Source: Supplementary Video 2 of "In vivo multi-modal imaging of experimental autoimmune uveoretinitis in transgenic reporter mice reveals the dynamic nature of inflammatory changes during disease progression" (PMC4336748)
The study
The authors image the back of the eye (fundus) in living, anaesthetised reporter mice whose myeloid immune cells are fluorescent. They compare naïve mice with mice immunized with a retinal peptide (IRBP 1–20) to induce experimental autoimmune uveoretinitis, a model of human posterior uveitis.

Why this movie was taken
It shows the baseline in a naïve, non-immunized C57Bl/6 J LysM-eGFP mouse. eGFP (green) is expressed from the lysozyme M locus and marks myelomonocytic cells: high in neutrophils, lower in macrophages. These mice do not carry the rd8 retinal degeneration mutation. The pupil is dilated and the fundus is filmed through it with a Micron III camera in green fluorescent mode. There is one panel, a round field of view on black, with no labels, clock or scale bar. It is described as real time, about 5 s at 20 frames per second; the file has 118 frames, so the exact length is slightly uncertain.

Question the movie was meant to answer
What LysM-eGFP+ cells, if any, can be seen in the living retina before disease is induced, where are they, and how do they behave over a few seconds?

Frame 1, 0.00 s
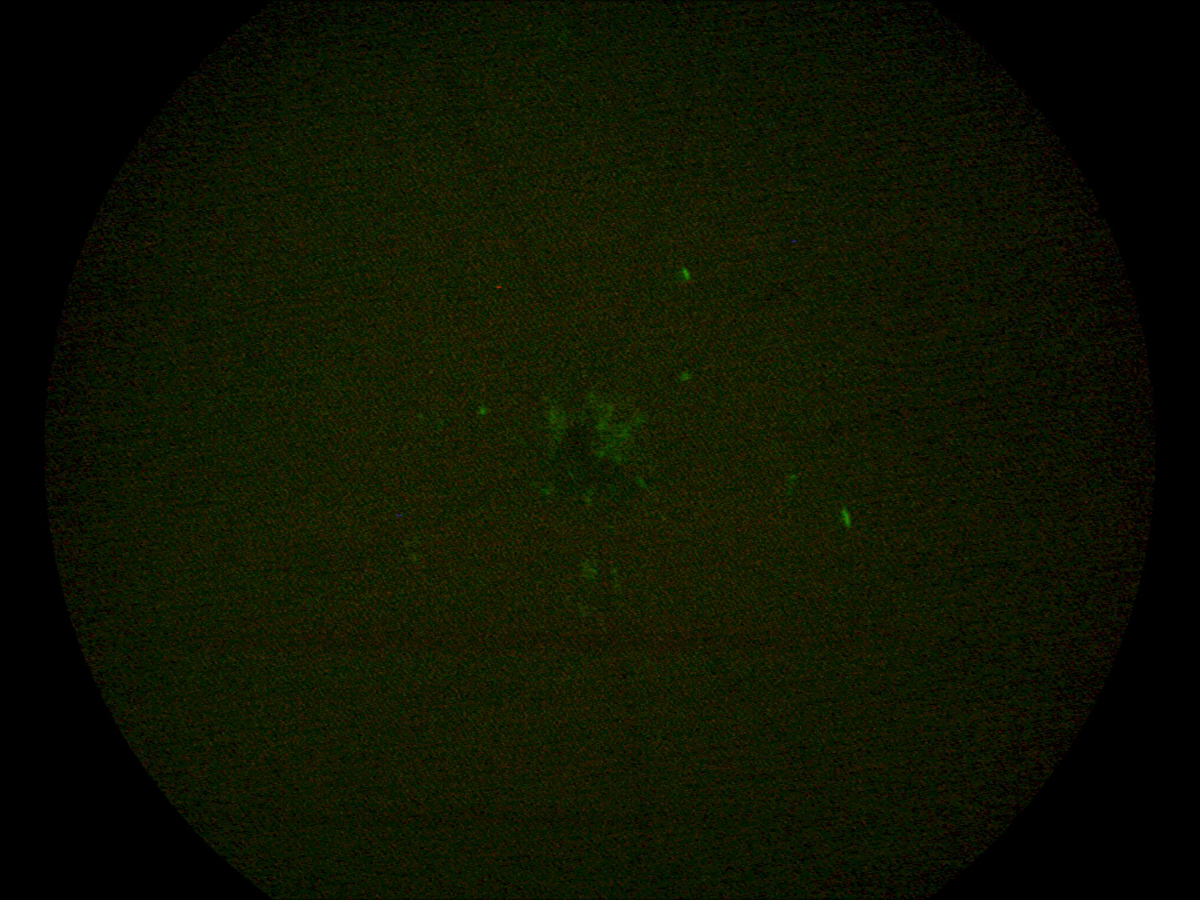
The healthy retina keeps circulating leukocytes inside its vessels. Its arteries and veins enter and leave at the optic disc and spread over the inner surface, and the tight endothelium of the blood–retina barrier, with few adhesion molecules at rest, normally lets neutrophils and monocytes pass through with the blood. Microglia survey the tissue itself, while macrophages sit along vessels and at the disc margin. The LysM reporter favours neutrophils, with weaker signal in macrophages; in other work, resting microglia express little of it. Uveitis would activate the endothelium and recruit these cells, so this naïve eye sets the baseline: who is already here, and do they stay or flow past?

At this moment the retina holds very few eGFP+ cells. A dim, patchy cluster surrounds a darker centre that is probably the optic disc, with a few faint spots nearby; these fit resident macrophages with low reporter expression, perhaps blurred by lying out of the focal plane. Two brighter, short, elongated signals lie apart from the disc, and most of the remaining retina is empty. They could be neutrophils or monocytes carried in vessels and smeared by flow during the exposure, or stationary elongated cells. One frame cannot separate these; the next ones should.

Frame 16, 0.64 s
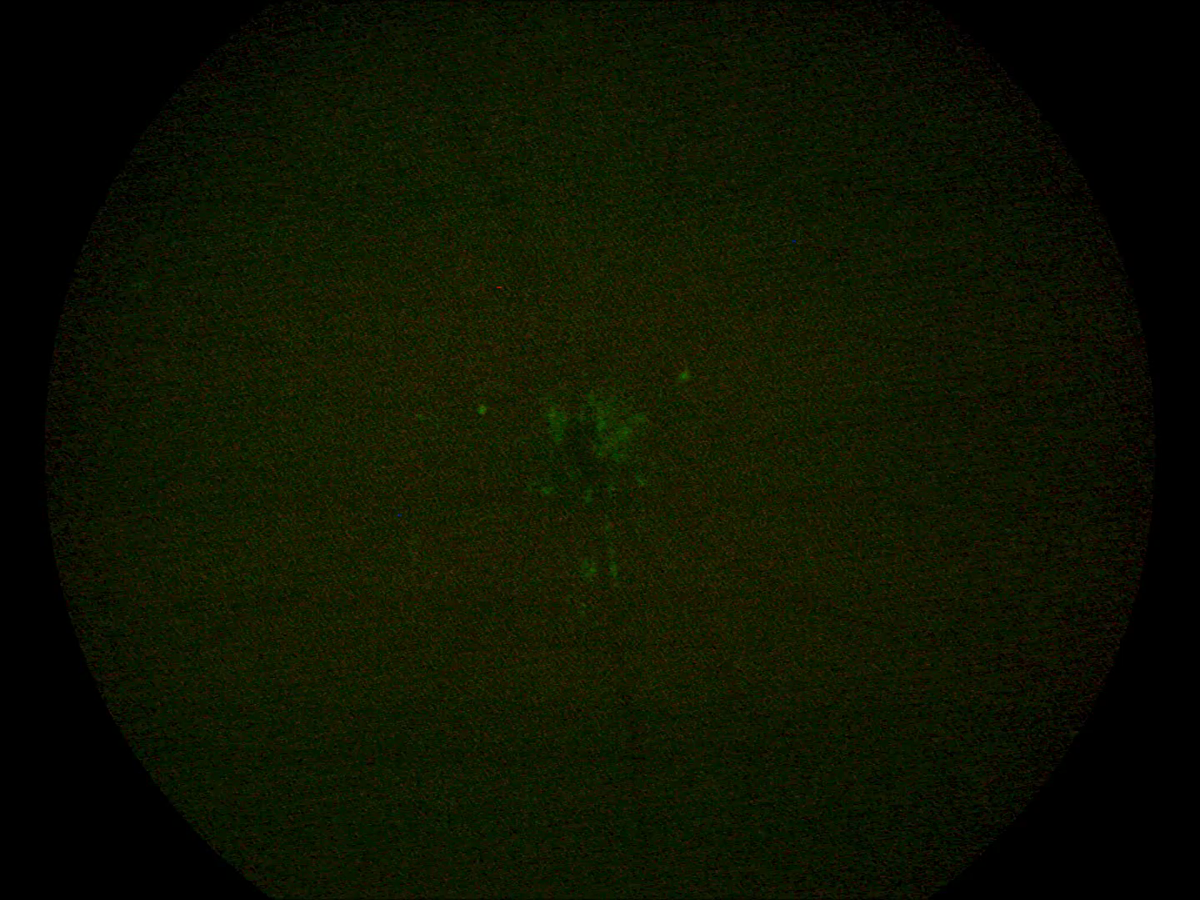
The retina is clearing its brightest eGFP+ cells with the blood. Both elongated cells shift within the first 0.2 s and are gone by about 0.34 s, which settles the earlier question: they were travelling, not stationary. Crawling leukocytes in other tissues cover only micrometres per minute, so flow must be carrying these. A fainter cell behind the one farther from the disc draws out at 0.09 s into a curved trail that catches it up, so two leukocytes are probably in file in one winding capillary. From 0.13 to 0.30 s one of them barely moves while the other is carried past. In healthy mouse retina, neutrophils do pass single capillary branches, deforming into tube shapes (PMC12283074). Their brightness fits neutrophils, though monocytes remain possible.

A compact cell shows just outside the disc at 0.34 s only. At 0.38 s a thin radial streak marks a much faster cell, probably in a large vessel, and at 0.60–0.64 s another streak moves toward the disc beside the paired patches.

The disc-margin cluster, the two spots flanking it and the paired patches hold position, as resident macrophages would, although under a second cannot exclude adherent leukocytes.

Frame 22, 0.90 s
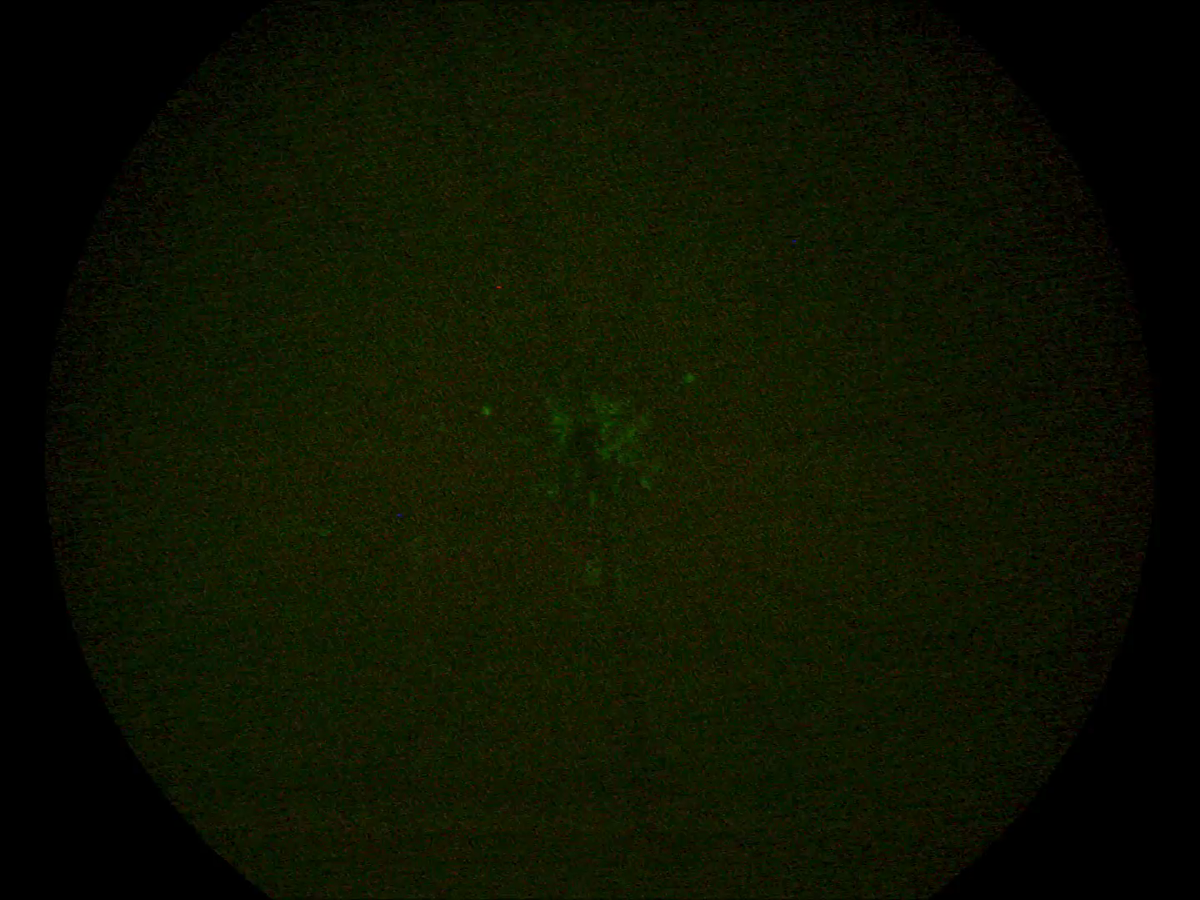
The naïve retina is in a quiet interval: its eGFP+ cells stay put, and no new bright leukocyte clearly crosses the field. The disc-margin cluster and the two compact cells flanking it shift slightly together while keeping their spacing, so the whole eye has moved, probably with breathing, and no cell has migrated. Flow cleared the earlier cells within a few tenths of a second, so cells that stay this long must be held in place, either as resident macrophages in the tissue or along vessels, or as leukocytes arrested against the endothelium.

The pair of patches beyond the disc fades and partly returns, which fits weak signal near the detection limit better than cells leaving. A very faint streak well to one side of the disc at the end could be another leukocyte in transit, but it is too weak to be sure. The gap between clear passages suggests that bright LysM+ cells cross this retina only intermittently.

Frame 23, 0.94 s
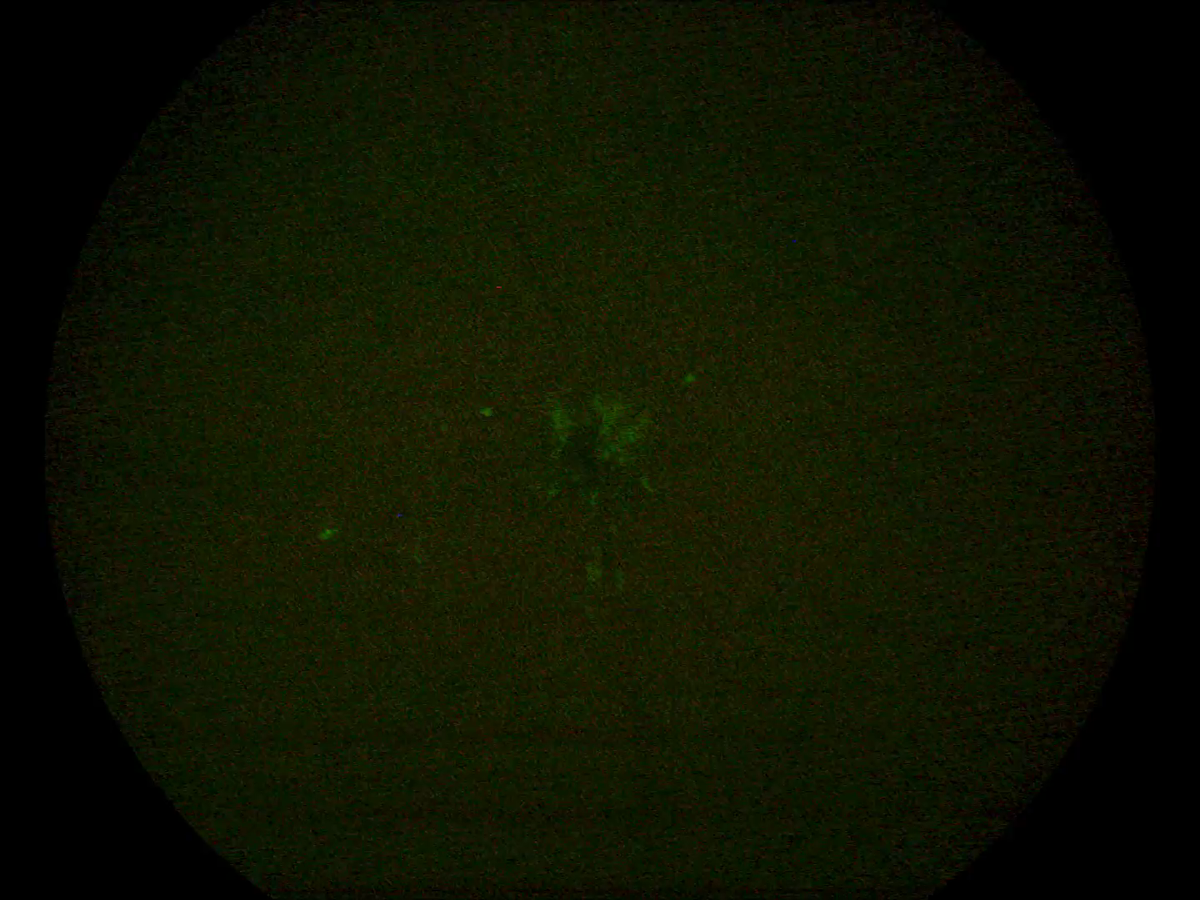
Another leukocyte is now probably passing through the retinal circulation, ending the quiet interval. The doubtful faint streak to one side of the disc has become a compact, bright, slightly elongated eGFP+ cell in almost the same place, so it was probably a real cell. It has moved much less than its own length, so it need not have arrived within this one frame. It may have been stretched or out of focus a moment earlier, perhaps rising from a deeper capillary layer, and slowing would also concentrate its light. Its brightness fits a neutrophil, though a monocyte remains possible. Whether it is held in a capillary, briefly plugs it or flows on needs the next frames.

A much fainter short signal between this cell and the disc is not a second traveller: it has occupied the same spot since the start, so it is probably a dim resident. The disc-margin cells, the two flanking cells and the paired patches keep their places too. They look sharper together, which reflects image refresh rather than increased reporter expression.

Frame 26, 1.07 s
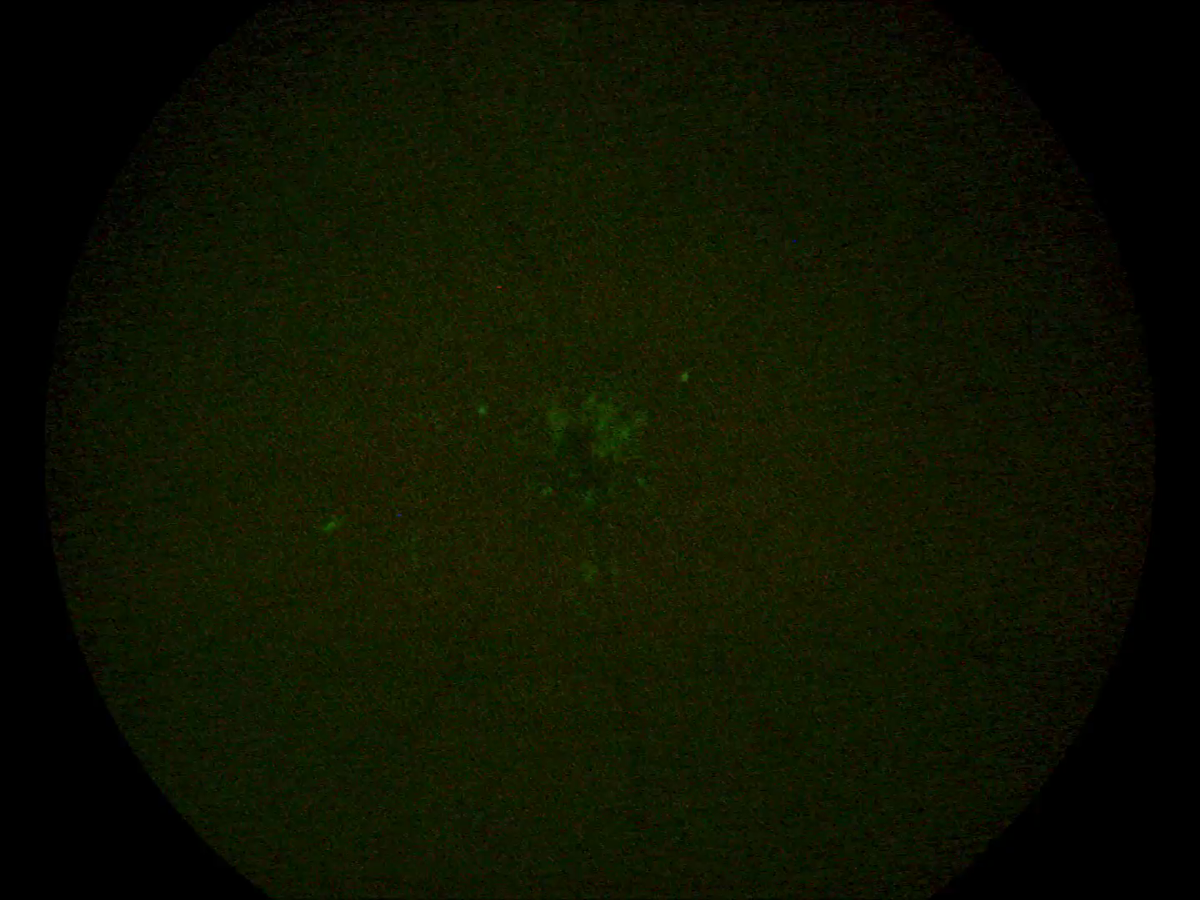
The bright eGFP+ cell to one side of the disc is being held up rather than swept away. It fades to less than half its brightness at 1.03 s, then returns at 1.07 s as a slender cell. The two flanking cells stay visible throughout, so a loss of focus across the whole eye does not explain the fading. The dim image at 1.03 s lies between the places before and after, so this is most simply one cell edging along its path. After allowing for a small shared eye movement, it has moved at most about its own length since 0.94 s, roughly along its long axis and toward the disc. A neutrophil squeezing slowly through a narrow capillary would look like this, dimming if it briefly stretches or leaves the focal plane. A weak endothelial tether could also slow it.

The disc-margin cells and paired patches hold position, again fitting residents.

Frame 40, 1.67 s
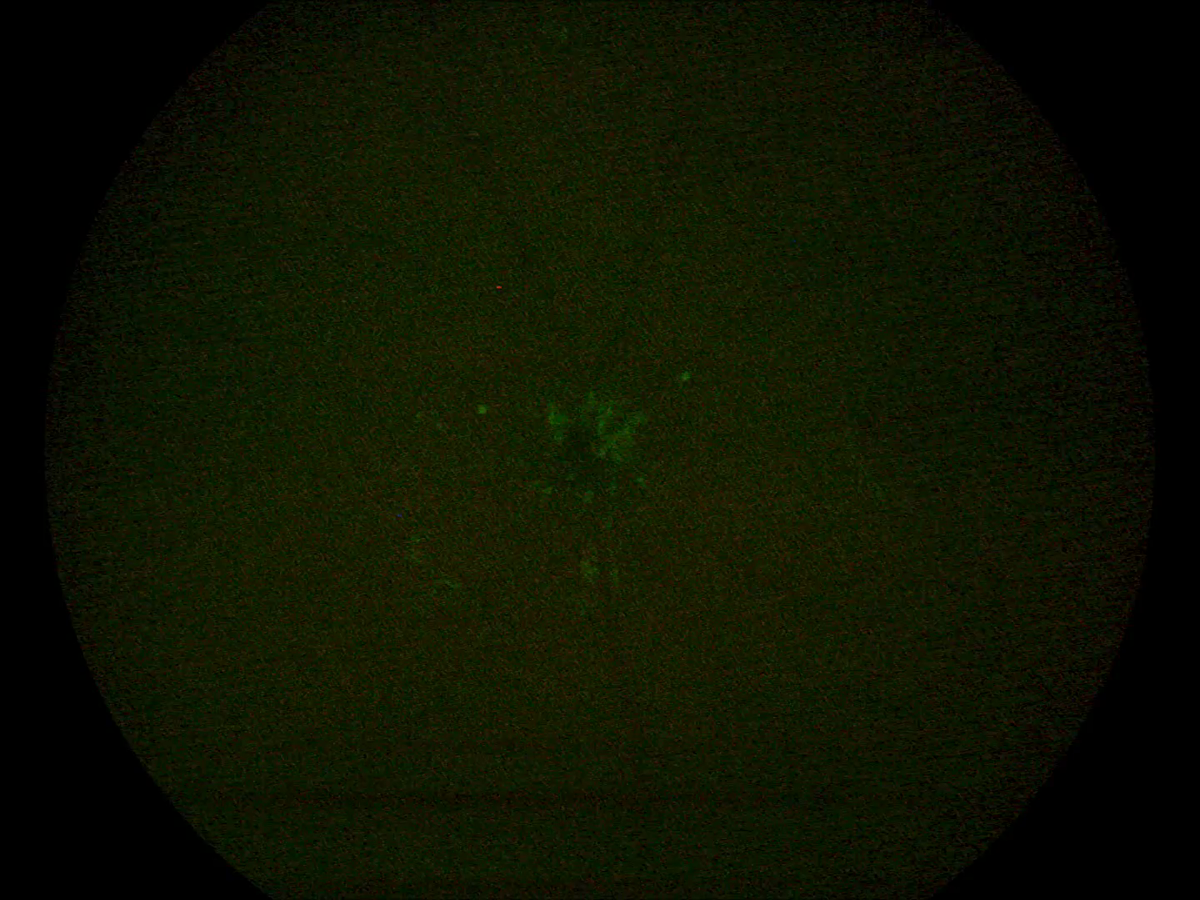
The retina is moving leukocytes at two very different speeds, through two classes of vessel. The eGFP+ cell that was held up is released: by 1.15 s it has moved toward the disc, while the flanking cells stay put. A fainter signal, perhaps the same cell on a bent path, remains nearby from 1.24 to 1.28 s, and it is gone by 1.37 s. That suits a brief squeeze through a capillary better than arrest on the endothelium.

Meanwhile a fast cell runs straight to the disc. A thin radial streak lies well out at 1.24 s, nearer at 1.32 s and at the disc margin at 1.37 s, each starting where the last one ended, then it vanishes. It follows one of the large vessels that show as dark lines radiating from the disc. Retinal veins carry blood toward the disc, so this inward course identifies a vein. By 1.67 s a faint curved streak, well outside the paired patches and on the released cell's side of the disc, may be another capillary transit.

The disc-margin cells, both flanking cells and the paired patches remain in place, strengthening the case for a resident population distinct from passing cells.

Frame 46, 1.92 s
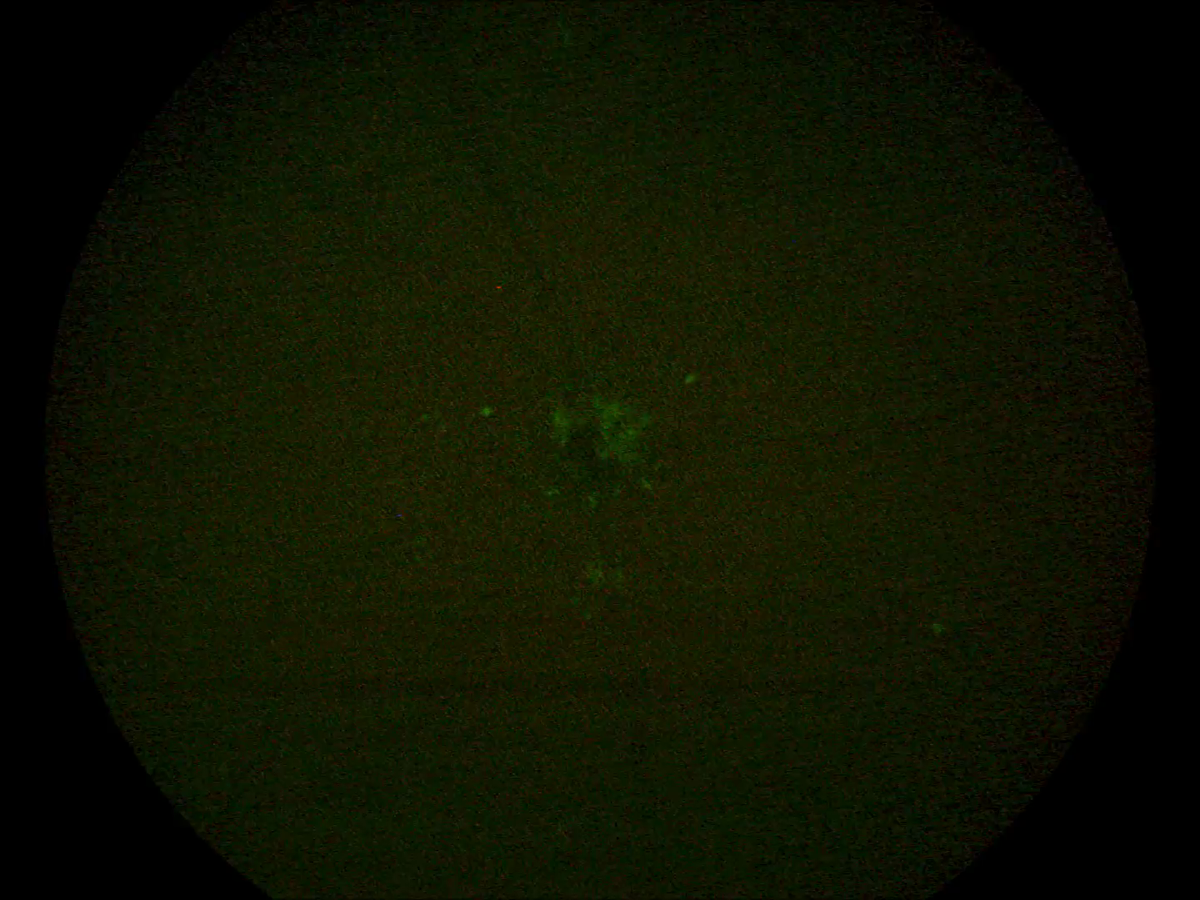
The naïve retina is now passing at least three eGFP+ leukocytes at once through separate small vessels. One appears beyond a flanking cell at 1.75 s, elongates, then turns a corner and is lost by 1.92 s. A second, far from the disc, creeps away from it, changing from compact to slender and covering more distance with each new image, as if released from a tight segment. The faint curved streak at 1.67 s was probably real: a patch appears further along the same course, moves up beside the paired patches by 1.88 s and is then gone.

These bent paths, changing shapes and uneven speeds fit leukocytes deforming through capillaries. Apparent pauses, as between 1.75 and 1.79 s, are probably repeated images. Three simultaneous transits weaken my view that passage is sparse; weak or out-of-focus cells were probably missed.

The disc-margin cells, flanking cells and paired patches remain, apart from a slight shared eye movement. No passing cell joins them.

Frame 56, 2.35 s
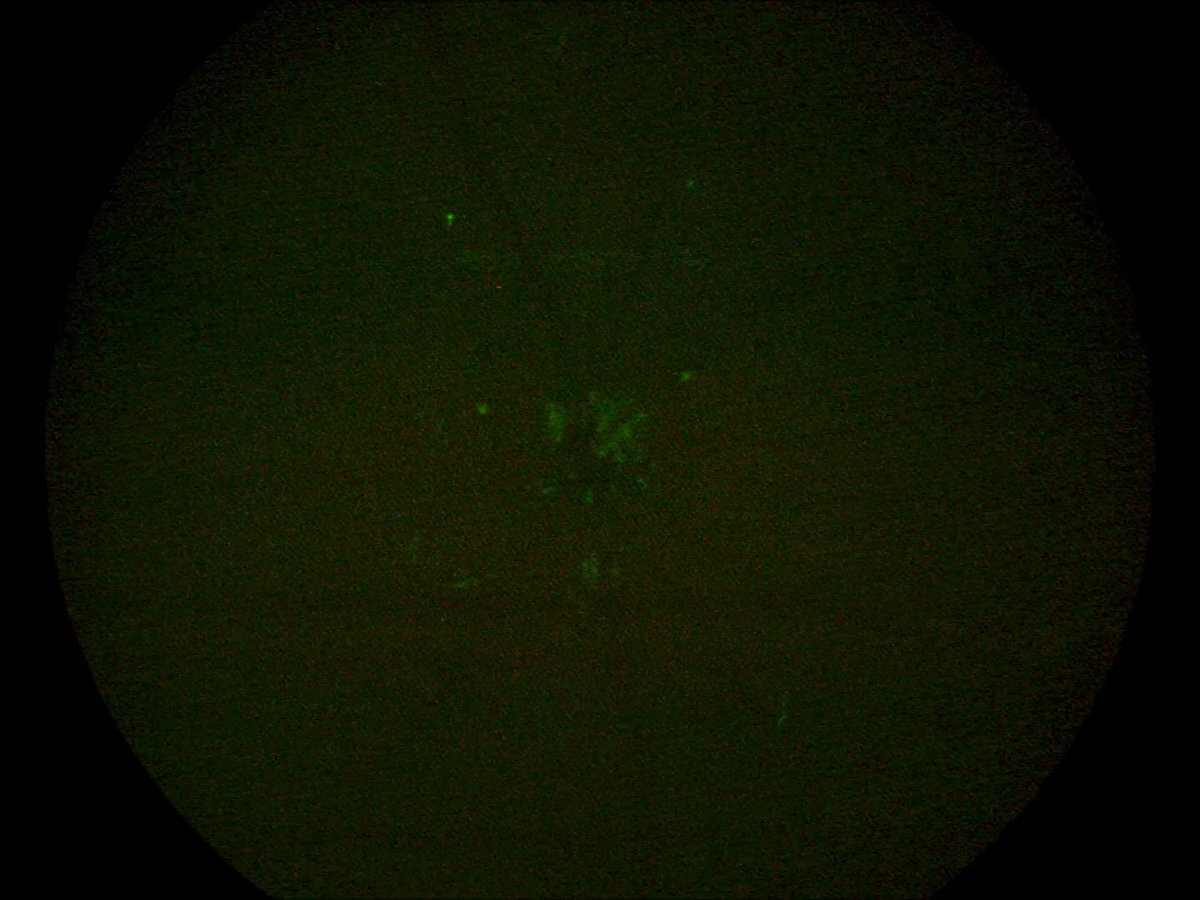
A leukocyte now pauses beside the optic disc, then moves on. It arrives at 2.05 s as a drawn-out eGFP+ cell just outside the margin, and by 2.09 s it is compact and bright a short distance away. It stays there through 2.22 s and is gone at 2.26 s, while the nearby flanking cell stays. Slowing concentrates a cell's light in one spot, so the brightening need not mean stronger reporter expression. It was probably held briefly at a capillary bend or narrowing; a momentary endothelial tether is possible, but firm adhesion would last far longer.

Other vessels carry cells too. The distant cell creeps outward, elongates and is lost by 2.14 s. At 2.14 s a thin radial streak lies along another large vessel at the disc margin, probably a fast cell; one frame does not give its direction. Two more cells appear beyond the disc at 2.26 s, and one turns compact and bright by 2.35 s, perhaps another brief hold. Faint elongated signals elsewhere may be further transits.

The disc-margin cells, flanking cells and paired patches persist, still fitting residents.

